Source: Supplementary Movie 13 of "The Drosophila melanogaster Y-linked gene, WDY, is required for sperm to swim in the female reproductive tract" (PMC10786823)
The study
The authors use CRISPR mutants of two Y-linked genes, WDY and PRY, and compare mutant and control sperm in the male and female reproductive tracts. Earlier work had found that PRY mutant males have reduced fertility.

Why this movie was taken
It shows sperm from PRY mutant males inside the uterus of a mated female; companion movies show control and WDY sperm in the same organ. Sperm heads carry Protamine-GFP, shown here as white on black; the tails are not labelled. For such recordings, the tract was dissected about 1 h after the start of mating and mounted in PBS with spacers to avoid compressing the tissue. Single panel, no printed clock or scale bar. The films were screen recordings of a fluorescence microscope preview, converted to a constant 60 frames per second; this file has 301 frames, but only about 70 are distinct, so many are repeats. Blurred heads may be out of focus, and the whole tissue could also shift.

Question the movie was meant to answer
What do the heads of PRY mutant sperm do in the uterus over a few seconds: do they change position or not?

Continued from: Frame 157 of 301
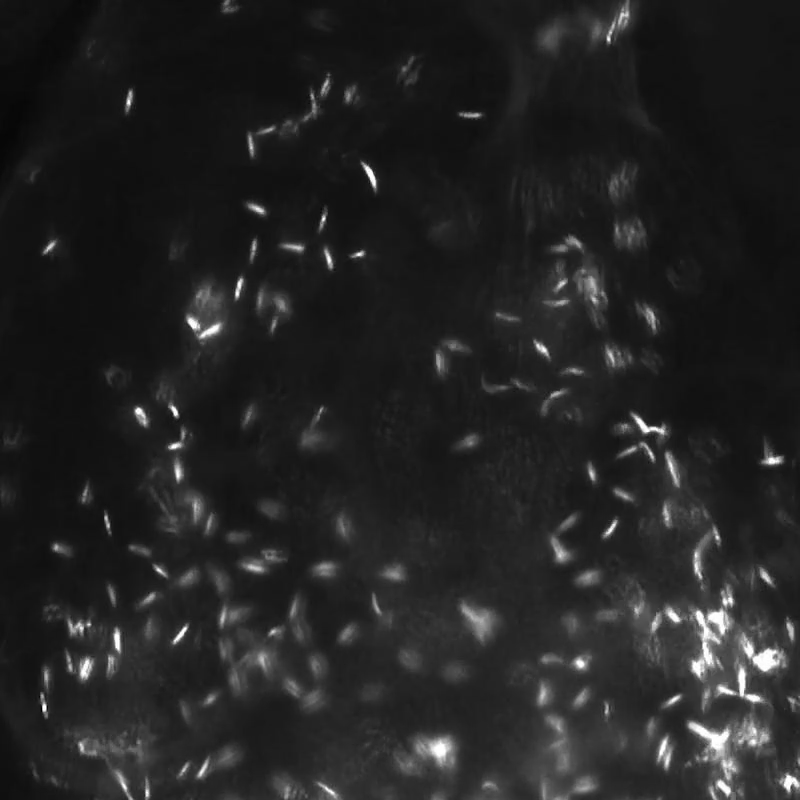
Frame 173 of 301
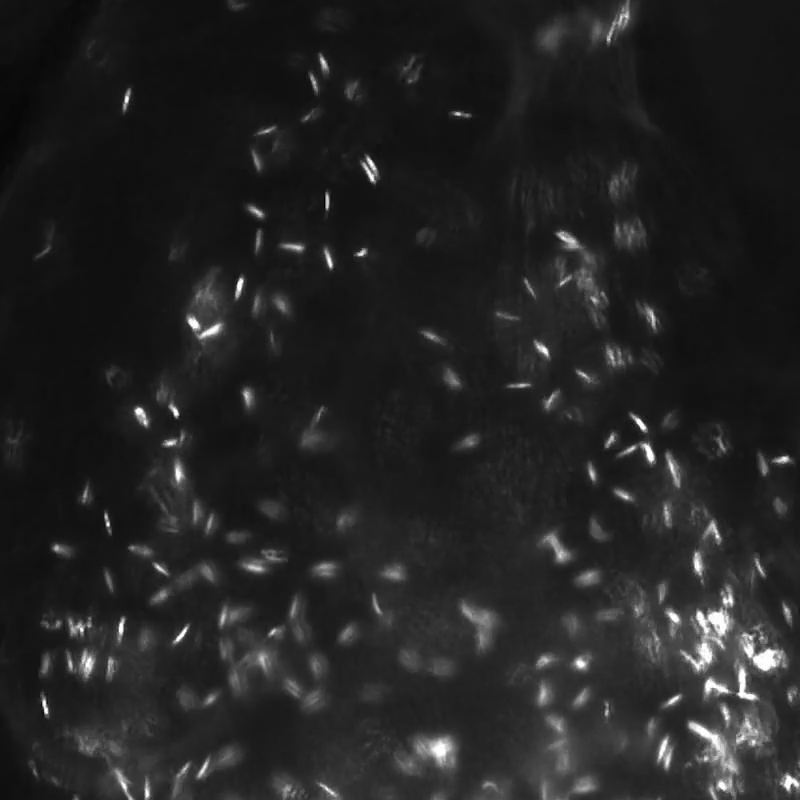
Contacts between motile PRY mutant sperm keep breaking up, and partners leave on their own courses. In the centre, the hook comes apart: one head slides up and away while the other glides down, so their tails are probably driving them separately. A knot of heads above the dense mass briefly draws into a star, then opens into separate needles, and an L-shaped pair by the outer wall also parts. Adhesion strong enough to hold sperm in fixed groups is therefore unlikely here.

Two apparently bowed shapes, one in the sparse upper uterus and one beside the dense mass, resolve into separate straight heads, so in these two the curve came from overlap rather than a bent nucleus. The head near the neck gains nearly another half length away from it. Another, beside the dense mass, turns crosswise, then seems to blur out of focus.

Most lower heads and the uterine outline hold, so motion remains individual, without shared progress toward storage.

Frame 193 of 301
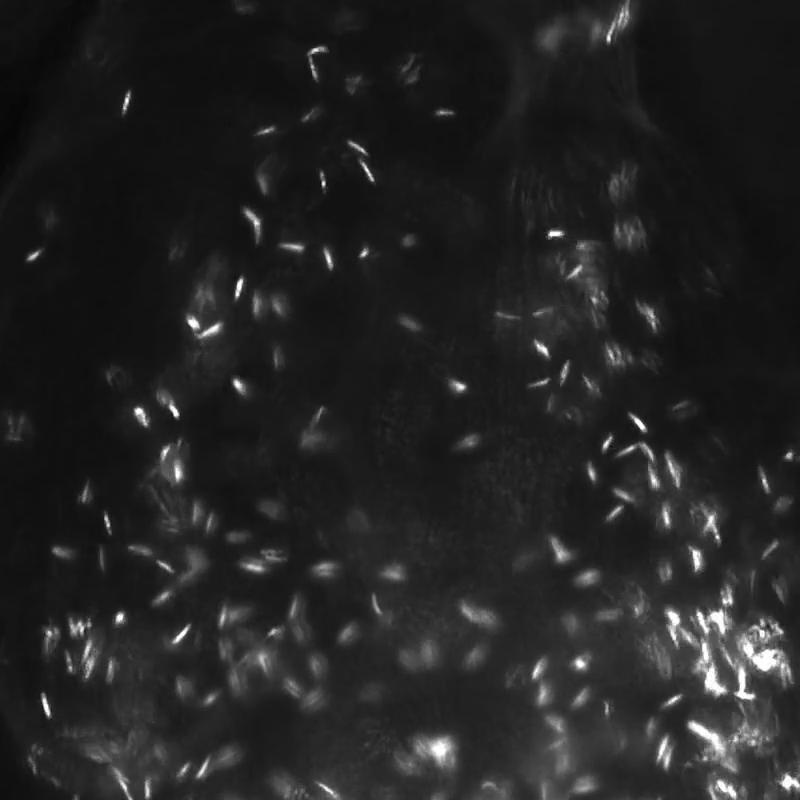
Motile PRY mutant sperm keep gliding, and some in the lower uterus, whose heads I had mostly counted as still, now move too. A bent, blurred shape there separates into two heads, and a dim head beside it turns upright, so immobility there is less complete than I suggested; defocus probably hides small movements.

Above the dense mass, one head glides upward by about its length while turning upright, as a crosswise neighbour slides toward it. A rounded blur nearby sharpens into an oblique needle as its nucleus probably enters the focal plane, and a speckled patch briefly gains a bright centre before fading, which fits a tilting, defocused head.

In the sparse upper uterus, an overlapping pair parts lengthwise and an upright head advances about its length, while the head near the neck still moves away from it. One striped-region head shrinks to a point, probably tipping end-on. The V-shaped pair opposite the dense mass and the uterine outline hold, still favouring individual tail beating.

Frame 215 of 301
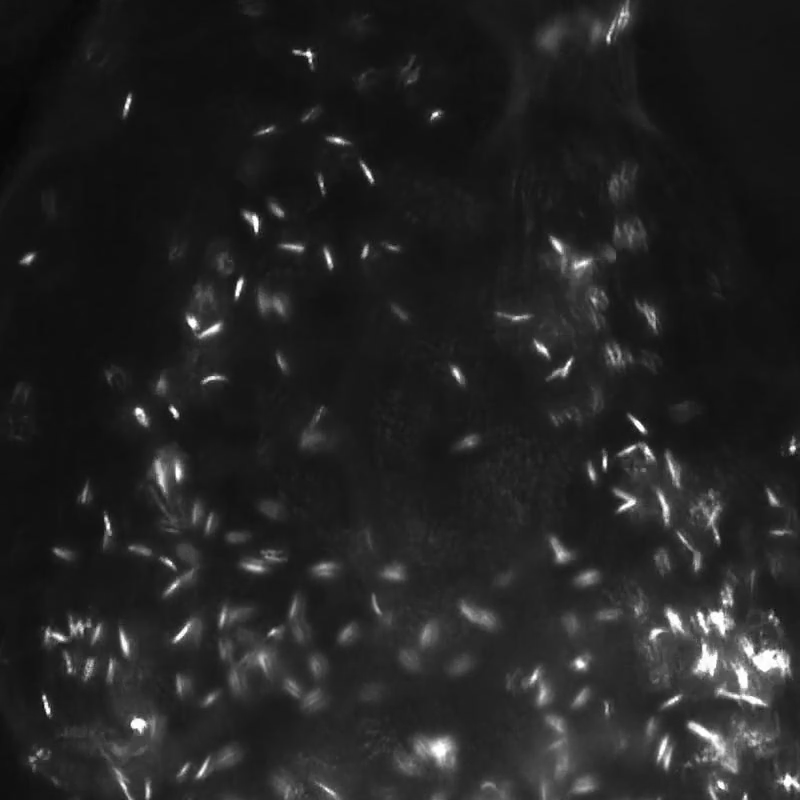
Motile PRY mutant sperm keep gliding and turning, and the dense mass loosens at its edges. At its base, the L-shaped heads rearrange into a long crosswise line, probably two needles end to end, while a hooked head extends from its inner side. Just above, one head glides down into line with a partner, two others close into a V, and an overlapping pair slides apart lengthwise. Opposing movements this close together fit separate flagellar beats better than flow.

On the opposite side, a lone head swings crosswise, travels about a head length and becomes arched as it turns. Overlap explained some earlier bowed shapes, but this head has no neighbour touching it, so its nucleus may truly flex as the tail steers it, unless rotation during exposure smeared it.

The head near the neck slows and shortens to a bright spot, probably tipping or turning again. A lower bright point gives way to a needle, and blurred lower-central heads separate, supporting hidden motility there. The V opposite the mass and the uterine outline hold; no shared heading emerges.

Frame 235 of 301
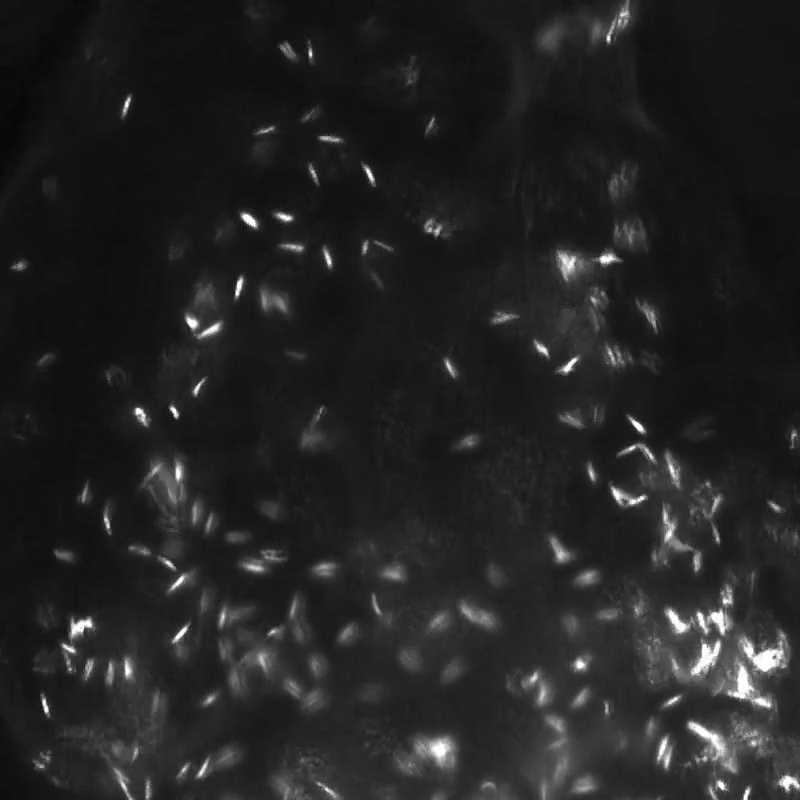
Motile PRY mutant sperm keep gliding and re-pairing, most visibly above the dense mass. There, one small upright head slides down by more than its length into the V-shaped pair, turning it into a U, while the other upright head beside it stays put. Just below, another head slips down until it meets the zigzag chain. Such selective movement among still neighbours again fits individual tail beating.

The arched head opposite the mass straightens into an oblique needle as it moves, so its curve was either a brief flexing or a smear of rotation, not a fixed nuclear bend. The head near the neck lengthens again and still moves away from it, supporting the tipping interpretation. The overlapping pair in the sparse upper uterus separates, and a speckled bright head appears in the centre, probably entering focus, while the bright point in the lower uterus disappears.

The V opposite the mass, many lower heads and the uterine outline hold, with no shared heading.

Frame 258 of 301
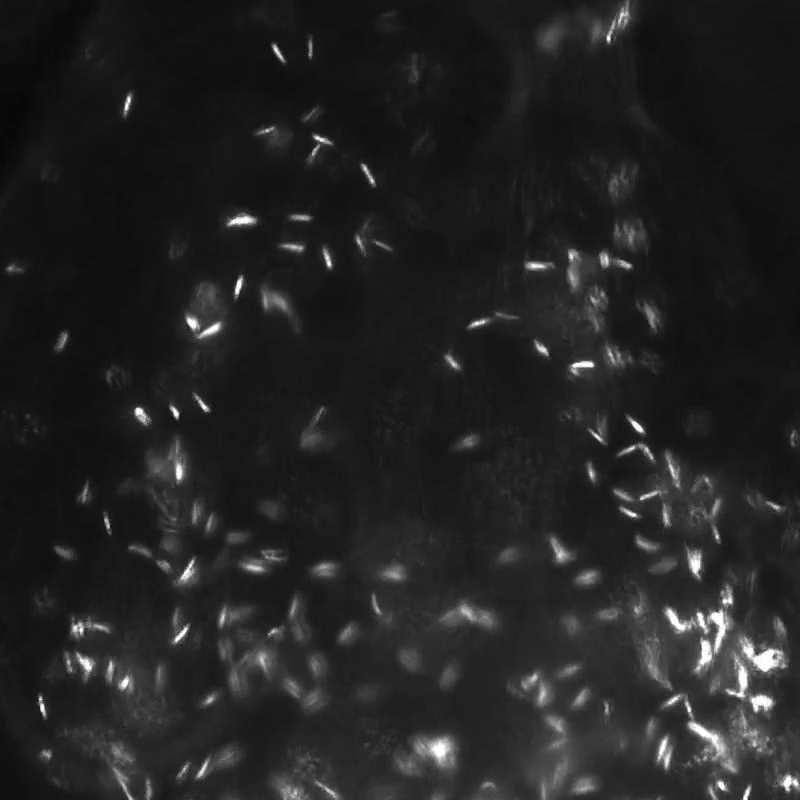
Motile PRY mutant sperm keep sliding apart, and the contact made in the last interval already loosens. In the ring of heads above the dense mass, the U opens progressively into three separate needles, while the inverted V above it stays put. Just below, the zigzag chain breaks up over about a third of a second of playback, some of its heads blurring as they probably leave the focal plane. These sperm were apparently crowded together rather than bound. By contrast, the V opposite the mass, the base pair of the other ring-like cluster, has not moved, so contacts here range from passing to unchanging.

In the sparse upper uterus, one head shifts outward while turning crosswise as its neighbour slides the opposite way, which a shared current would not readily produce. Below the striped heads, one needle emerges from a bright clump and another slides lengthwise out of an overlapping pair, both toward the centre.

In the lower uterus, a bright point gives way to a crosswise head, probably tipping back from end-on, and two blurred heads meet. Many lower heads and the uterine outline hold, so motion remains individual, without a common heading.

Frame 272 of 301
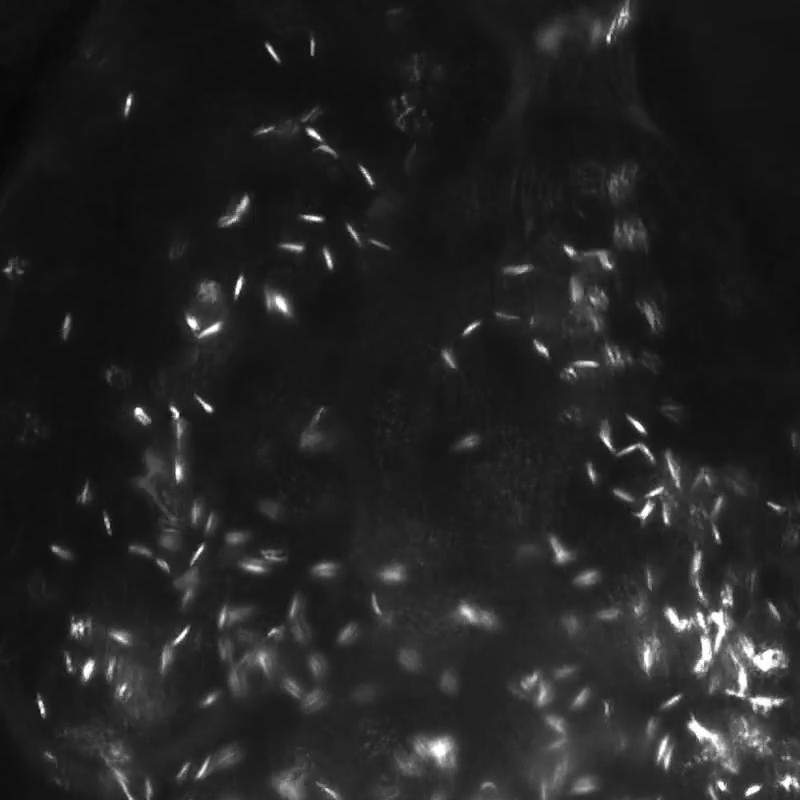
Motile PRY mutant sperm keep swimming singly to the end of this interval, and a new contact forms while old ones break. At the base of the ring above the dense mass, another head joins the lowest needle to make a hook, probably the blurred one below rising into focus, and the hook then closes into an oblique head against its neighbour. The inverted V above stays put. Just below, a bright wedge draws out lengthwise toward the dense mass, probably overlapping heads sliding past each other, so sperm can approach the mass as well as leave it.

Beside the mass, a hazy streak condenses into an upright patch, fitting a nucleus tilting through the focal plane. In the sparse upper uterus, one head swings from crosswise to oblique and a blurred arc sharpens into a needle.

Positions change in jumps because preview frames repeat, so pauses here are not evidence of beating bouts. The V opposite the mass, many lower heads and the uterine outline hold, with no shared heading.

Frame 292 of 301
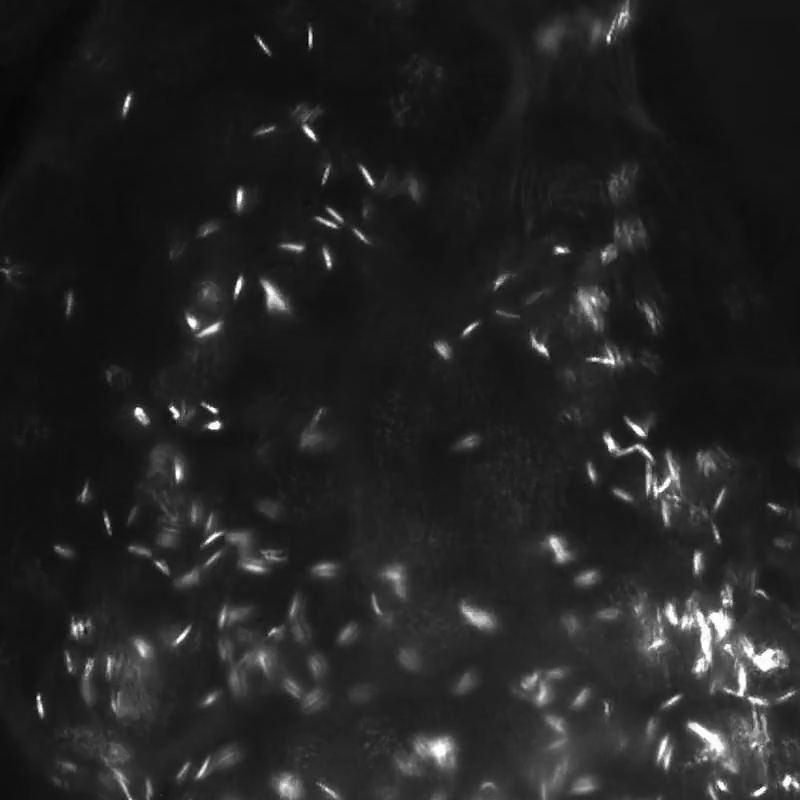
Motile PRY mutant sperm keep gliding, pivoting and changing partners, so motility persists almost to the end of the recording. At the base of the ring above the dense mass, two heads first open into a narrow U; the upright one then glides up about its own length to meet the inverted V, which stays put. Just above the mass, the end-to-end pair shortens to one needle, its lower partner probably having slipped into the mass or out of focus.

In the sparse upper uterus, a bent shape separates into an upright head and a dimmer oblique one, here overlap rather than a bent nucleus. Near the outer wall, one head moves upward by nearly its length. In the lower centre, a blurred head tilts and another shape becomes hooked, further evidence of hidden movement there.

The V opposite the mass and the uterine outline hold. PRY loss therefore leaves many sperm able to move individually, some over many head lengths, but head paths in this mutant alone cannot show whether their swimming is normal or directed enough for storage.

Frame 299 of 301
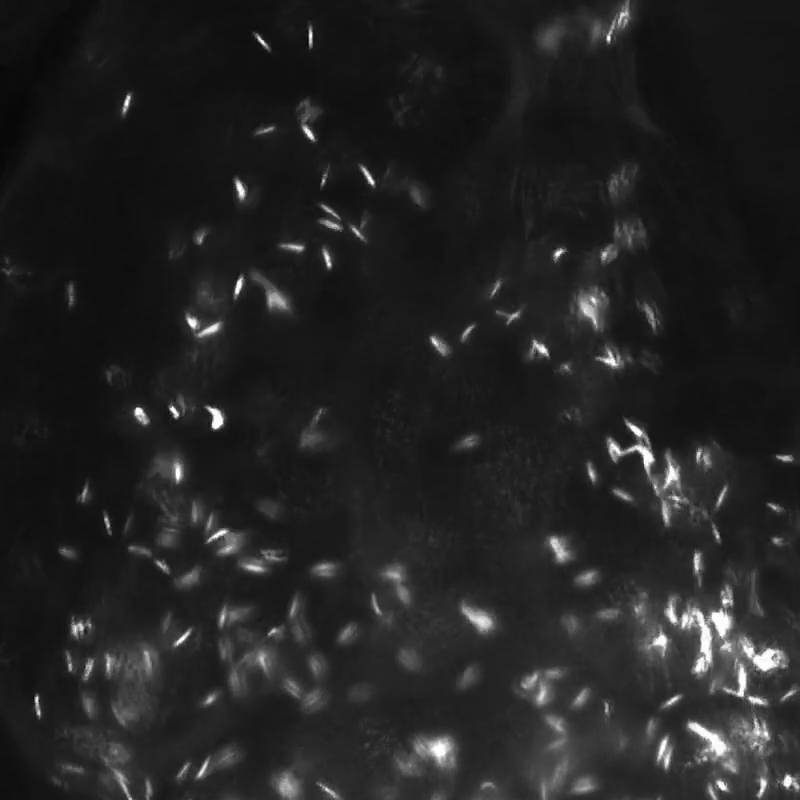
Motile PRY mutant sperm are still swimming as the recording ends, and contacts keep both forming and breaking. All the changes arrive in one updated preview image, so they show net displacement but not its speed or path. Between the striped heads and the centre, one head now crosses another to make a Y, while nearby a bent shape becomes an inverted V, probably as two overlapping heads pivot. In the tangle above the dense mass, the upper head now meets the zigzag and an upright segment is lost, again suggesting rearranging overlaps rather than fixed bonds.

On the opposite side, two separate heads merge into one bright curved shape, probably by sliding together, and in the lower centre the hooked blur separates into two heads. The V opposite the mass and the uterine outline hold. The mutant heads therefore do change position, probably through their own tail beating, alongside many nearly stationary sperm; comparison with controls is needed to judge whether that motility is normal.

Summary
Each sperm is a compact, Protamine-GFP-marked nucleus driven by a long, unlabelled flagellum. Flagellar beating, uterine muscle and fluid normally act together to bring sperm to the storage organs. Here, sperm from PRY mutant males fill the uterus in scattered groups and a dense mass. Over about 5 s of playback, a substantial subset turns, glides, tips through the focal plane and slides past neighbours. Movement is visible by 0.15 s, and glides longer than a head by 0.6 s. Travelling heads follow smooth, curved paths at typically about two head lengths per second, some for five to eight head lengths. One climbs to the narrow neck by 1.7 s, turns sharply beside the wall and travels away from it. Temporary pairs and chains form and separate throughout, while about fifty of some 160 resolved heads or clumps stay within a fraction of a head length from start to end. Because neighbours move independently while the uterine outline stays fixed, individual tail beating is the likeliest cause. No common heading toward storage appears: about as many paths lead away from the neck as toward it.

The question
Yes, many PRY mutant heads change position, and the movie answers this clearly. Compare frames 1, 74, 144, 215 and 299: heads in the sparse upper uterus and beside the dense mass are rearranged, while the V-shaped pair opposite the mass, many lower heads and the uterine outline stay put. Whole-tissue drift therefore cannot explain the movement. In the companion films, control heads also rearrange within a second, whereas most WDY heads keep their places, so by this simple test PRY sperm resemble control. Those films differ in brightness and view, so this is not a measure of equal motility. Tails are unseen, only about eight new images arrive per second, and defocus prevents a reliable motile fraction. The movie cannot tell whether PRY loss alters beating, direction or entry into storage.

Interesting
1. Still and moving heads lie side by side (frames 1 to 299). Still sperm may be immotile, tangled or held at the wall; the cross-shaped pair, one arm of which slid away by frame 131, shows that some are only temporarily still. The mixture is certain, its cause is not. Longer recordings with labelled tails and a viability dye, beside controls, would test this.

2. Some sperm change course abruptly. One turns aside at the neck (frames 102 to 131), and a central head probably reverses (frames 124 to 144). Drosophila sperm are reported to swim almost entirely tail-first in the female tract (PMC3098850), so the unseen tail may be steering. I am confident of the turn, less so of the reversal, and cannot say which end leads. Two-colour head and tail imaging at high speed would show this.

3. A few lone heads bow into an arc as they turn (frames 45, 151 and 215). The slender nucleus may flex as the tail steers it, or turning during exposure may smear it. Confidence is low; raw high-speed recordings would decide. The striped heads are probably a different matter: their stripes keep their places and continue as faint banding past the heads, as expected if out-of-focus heads are seen through the striated circular muscle of the uterine wall (PMC1526757). A muscle label would test that.

